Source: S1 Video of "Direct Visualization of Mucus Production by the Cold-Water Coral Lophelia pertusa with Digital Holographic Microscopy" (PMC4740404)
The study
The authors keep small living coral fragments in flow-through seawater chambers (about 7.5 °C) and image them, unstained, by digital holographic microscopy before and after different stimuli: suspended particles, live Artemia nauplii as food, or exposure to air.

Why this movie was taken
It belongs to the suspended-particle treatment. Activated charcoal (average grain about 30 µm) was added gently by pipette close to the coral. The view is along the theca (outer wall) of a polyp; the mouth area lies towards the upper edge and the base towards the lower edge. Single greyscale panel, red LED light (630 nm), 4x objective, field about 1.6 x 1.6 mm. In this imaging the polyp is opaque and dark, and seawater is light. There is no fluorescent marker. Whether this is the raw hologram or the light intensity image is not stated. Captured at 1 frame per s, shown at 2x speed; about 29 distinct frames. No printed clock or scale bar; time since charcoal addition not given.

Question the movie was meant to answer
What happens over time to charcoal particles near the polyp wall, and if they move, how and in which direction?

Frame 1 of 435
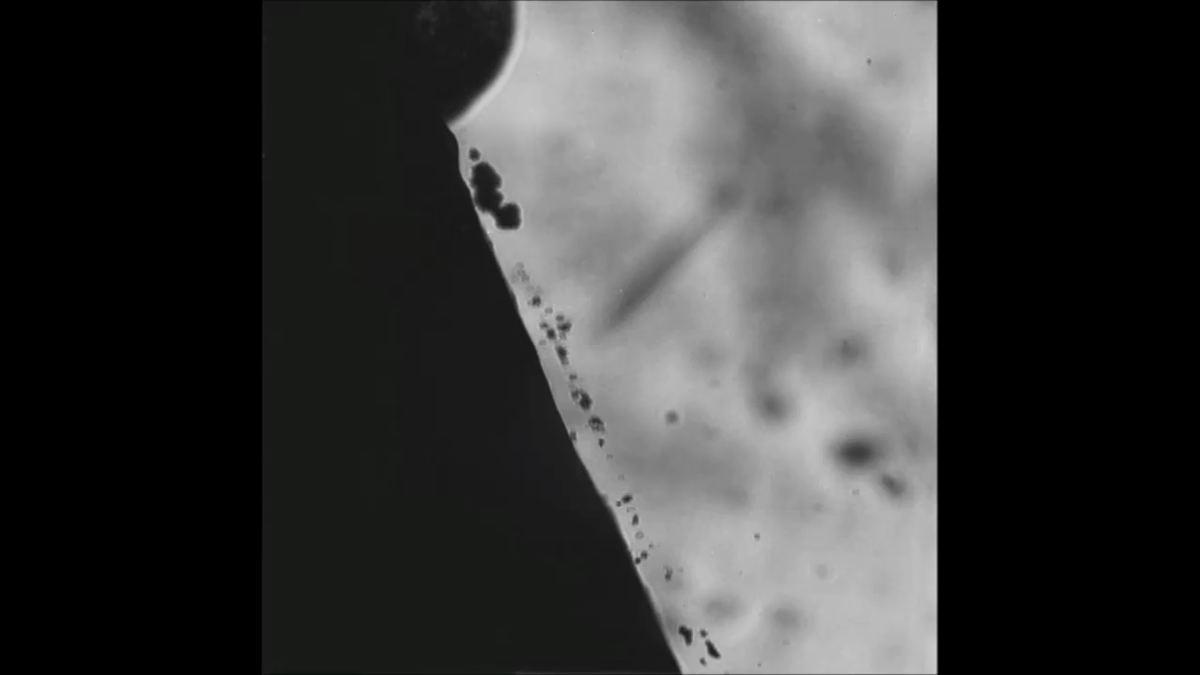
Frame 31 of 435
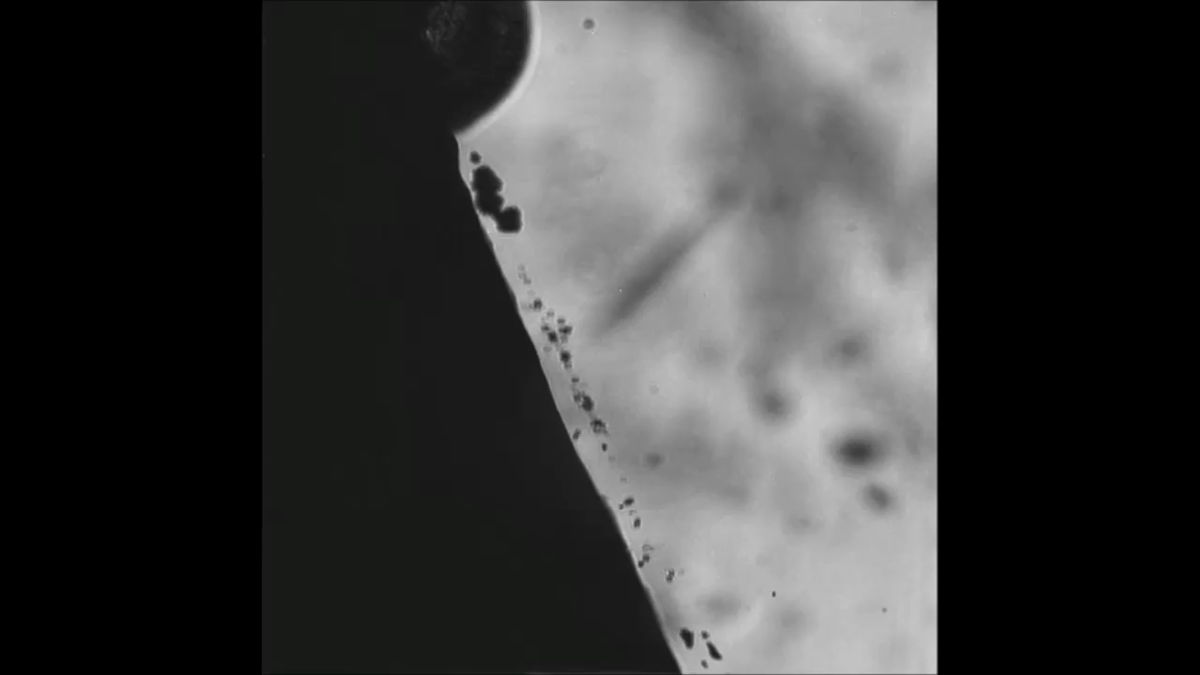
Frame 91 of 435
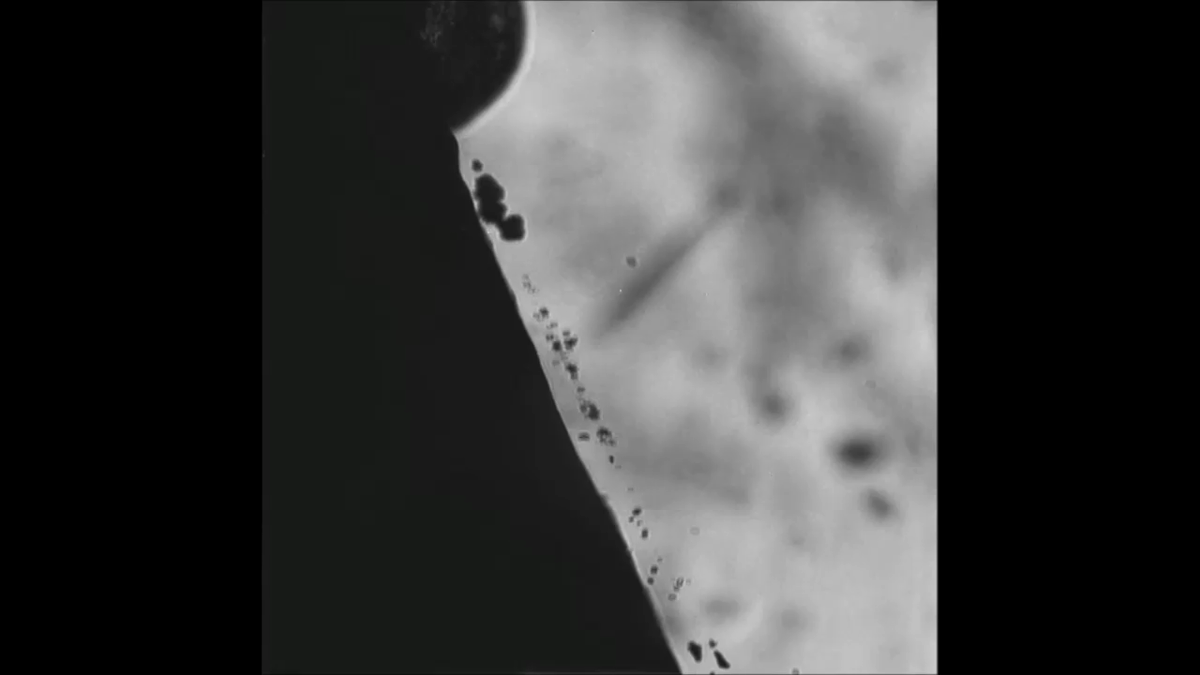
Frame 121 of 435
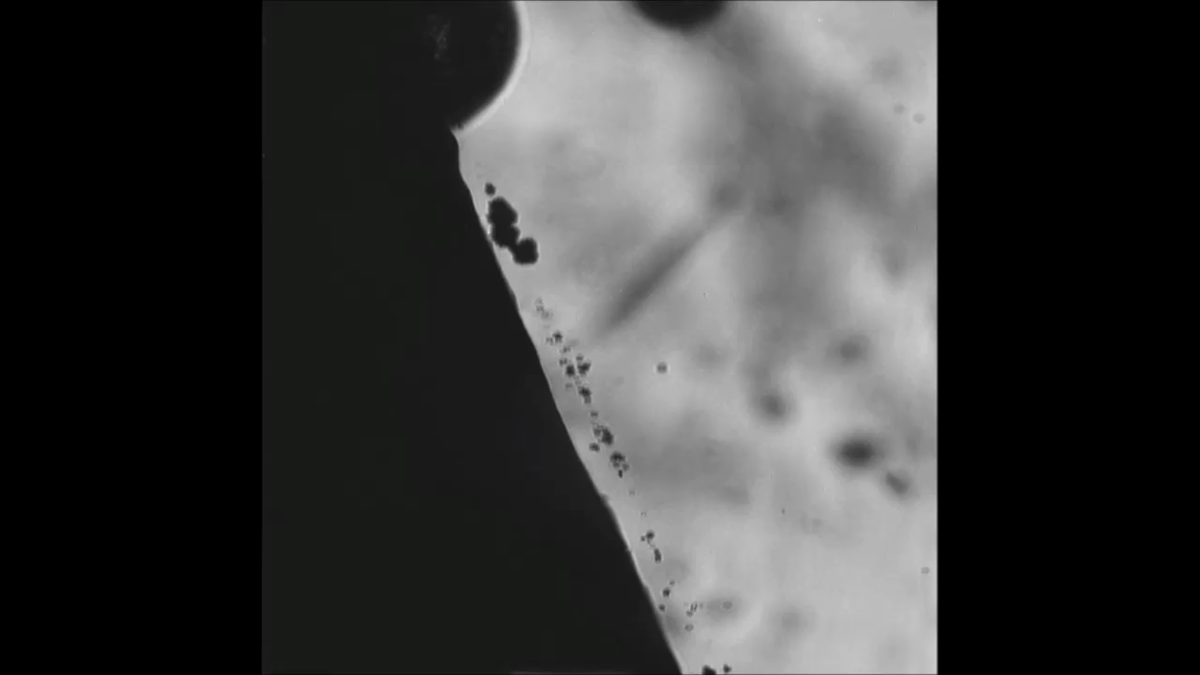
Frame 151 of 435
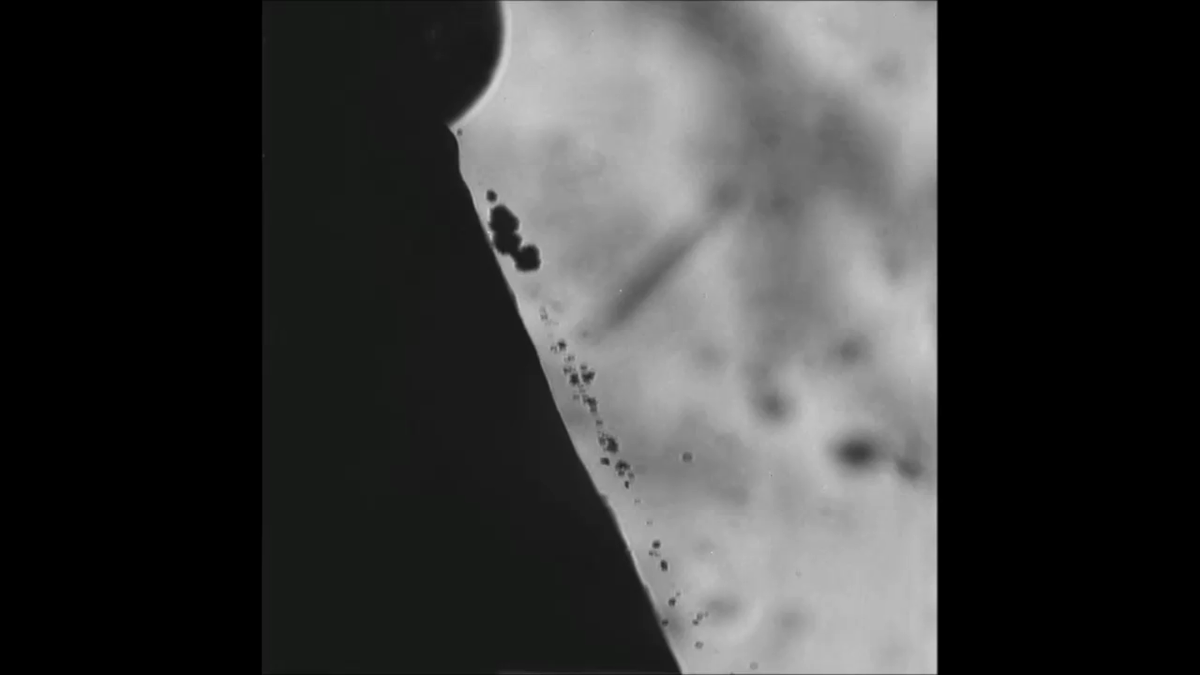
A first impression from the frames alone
An out-of-focus body drifts baseward, reverses, and leaves toward the oral side while free grains fall. Seen: the smaller blurred spot drifts baseward and toward the polyp until about frames 61-91, then reverses and moves outward and oralward, reaching the field edge by about frame 181. Its return is of the order of 150 µm. Its larger neighbour stays fixed, so this is not a stage shift. Its timing resembles the oral body, which bulges from about frame 31 and retracts to about frame 169. Inference: it may be the tip of another tentacle moving in coordination with the oral tissue, a suspended mucus string, a small swimmer, or charcoal in a return current. The notes do not mention it.

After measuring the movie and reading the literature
Blurred specks beside coral sway together
A blurred speck beside a cold-water coral really does drift one way and turn back, but five other blurred specks in the same movie make the same swings at the same moments, so it is more likely passive material rocked by the water or by mucus than a moving tentacle or animal.

The reversing speck is real, but it is not alone. What drives it cannot be tested here: there is no depth information, no pump-off or cilia-off control, and only one clip of this scene.

In the 29 distinct images, one per second, a defocused body of about 55 µm moves about 75 µm baseward and toward the theca, turns at d5-d6, and returns outward and oralward to the field edge by d12-d13. The static background and the large neighbour hold still, so stage and focus do not explain it.

Its company changes the reading. The movie contains 13 moving blurred tracks. Seven follow a reference speck, B; two of these are B itself, so five other objects, the body included, move in step with it (r = 0.93-0.96), each better than all 24 time shifts tried. Six tracks do not follow. Those six all lie within about 75 µm of the theca, and all followers lie farther out. A lone swimmer or a single tentacle tip would not take separate specks along.

The link with the oral tissue is not established. During the first excursion, position and oral-body area do correlate (r = 0.83, 11 points, one event). Afterwards B sways another 100 µm from side to side while the oral body is nearly still, and the sign of the correlation changes. A part in the first swing is not excluded.

The measurements do not all favour simple water flow. Four of four small free grains travel steadily baseward without reversing, and only one shows a weak trace of the sway. So the sway belongs to part of the water, possibly another depth. One pair of specks keeps its spacing within 8 and 4 µm, as a mucus sheet might, but the body and B change spacing by 7 and 17 µm. I therefore commit to passive common motion, at about 78%, and leave open whether mucus or free water carries the specks. That they are charcoal is inferred. The object that re-enters at the edge at d19-d22 may or may not be the same body.

In S4, 16 of 32 pairs of blurred tracks also share their steps, and 16 do not. S2 and S3 were uninformative.

The source paper describes only baseward transport in S1 and does not mark the sway in Fig 3. Its Discussion already says that strings are moved around by turbulence and cilia, and S4 shows circular motion. Ciliary vortices near coral tissue are known (PMC7200650). What remains new is a measured detail from one clip, and a caution: these specks are not independent, and one reversing speck is not evidence of behaviour.

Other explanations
1. Tentacle tip coordinated with oral tissue (about 7%). For: over d1-d11 BODY position against oral area r = 0.83 at zero lag, 0.87 at lag -1, but one excursion, 11 points; B's y also gives r = 0.86 over d1-d12, and baseward steps of B against oral steps r = 0.55 over the clip. A dark smear joins BODY to a dark band at d11-d12, so attachment is not excluded. Against: 5 separate objects share the sway; B sways about 100 µm in x while oral area stays within 10% of its range; B's x against oral area changes sign (-0.86 in d1-12, +0.69 in d13-28). 
2. Water pushed by the oral bulge (about 8%) could explain the first swing only. Against: bulge appears in a single second (d2 to d3) with BODY already moving, though d2 is a disturbed frame; later sways have no matching bulge. 
3. Small swimmer (about 2%). Against: 5 companions in step. 
4. Floating surface film or loose dirt in the light path (about 5%). For: B and E nearly rigid. Against: other spacings change; step size differs between objects (0.67-1.13). Untested without depth. 
5. Different particles mistaken for one: rejected for BODY d1-d11, found in every distinct frame at similar size and contrast. Not rejected for the edge object at d19-d22. 
6. Stage or focus artefact: rejected.

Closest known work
Nearest: PMC4740404 (source, opened). Same: it already says particle-laden strings are moved about by turbulence and cilia, and shows circular string motion in S4. Different: it does not mention the in-step back-and-forth of defocused specks in S1. 
PMC7200650 (passages opened): in Porites lutea, beating cilia make vortices of about 200-500 µm near the tissue under flow. Different species, near-tissue stationary vortices, not an in-phase sway. 
PMC13319206 (search opening only; not opened): ciliary flow in black corals, a lead only. 
Left as new: only the measured, in-step sway of 6 blurred objects in one 28 s clip.

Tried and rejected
Stage drift and jitter. Identity swap of BODY. Coupling to the oral body: strong in d1-d11, not sustained afterwards. A whole-field current: in-focus free grains do not reverse. My first grain test selected only baseward-moving grains, so it could not have shown reversal; it was redone without that selection (4 tracks), with 1 of 4 weakly following. A fourth companion D from a check is very faint (7 steps) and was not recovered by the detector in a check, so it is no longer counted. Finding BODY after the final stage shift: a blurred spot near (660,433) cannot be identified.

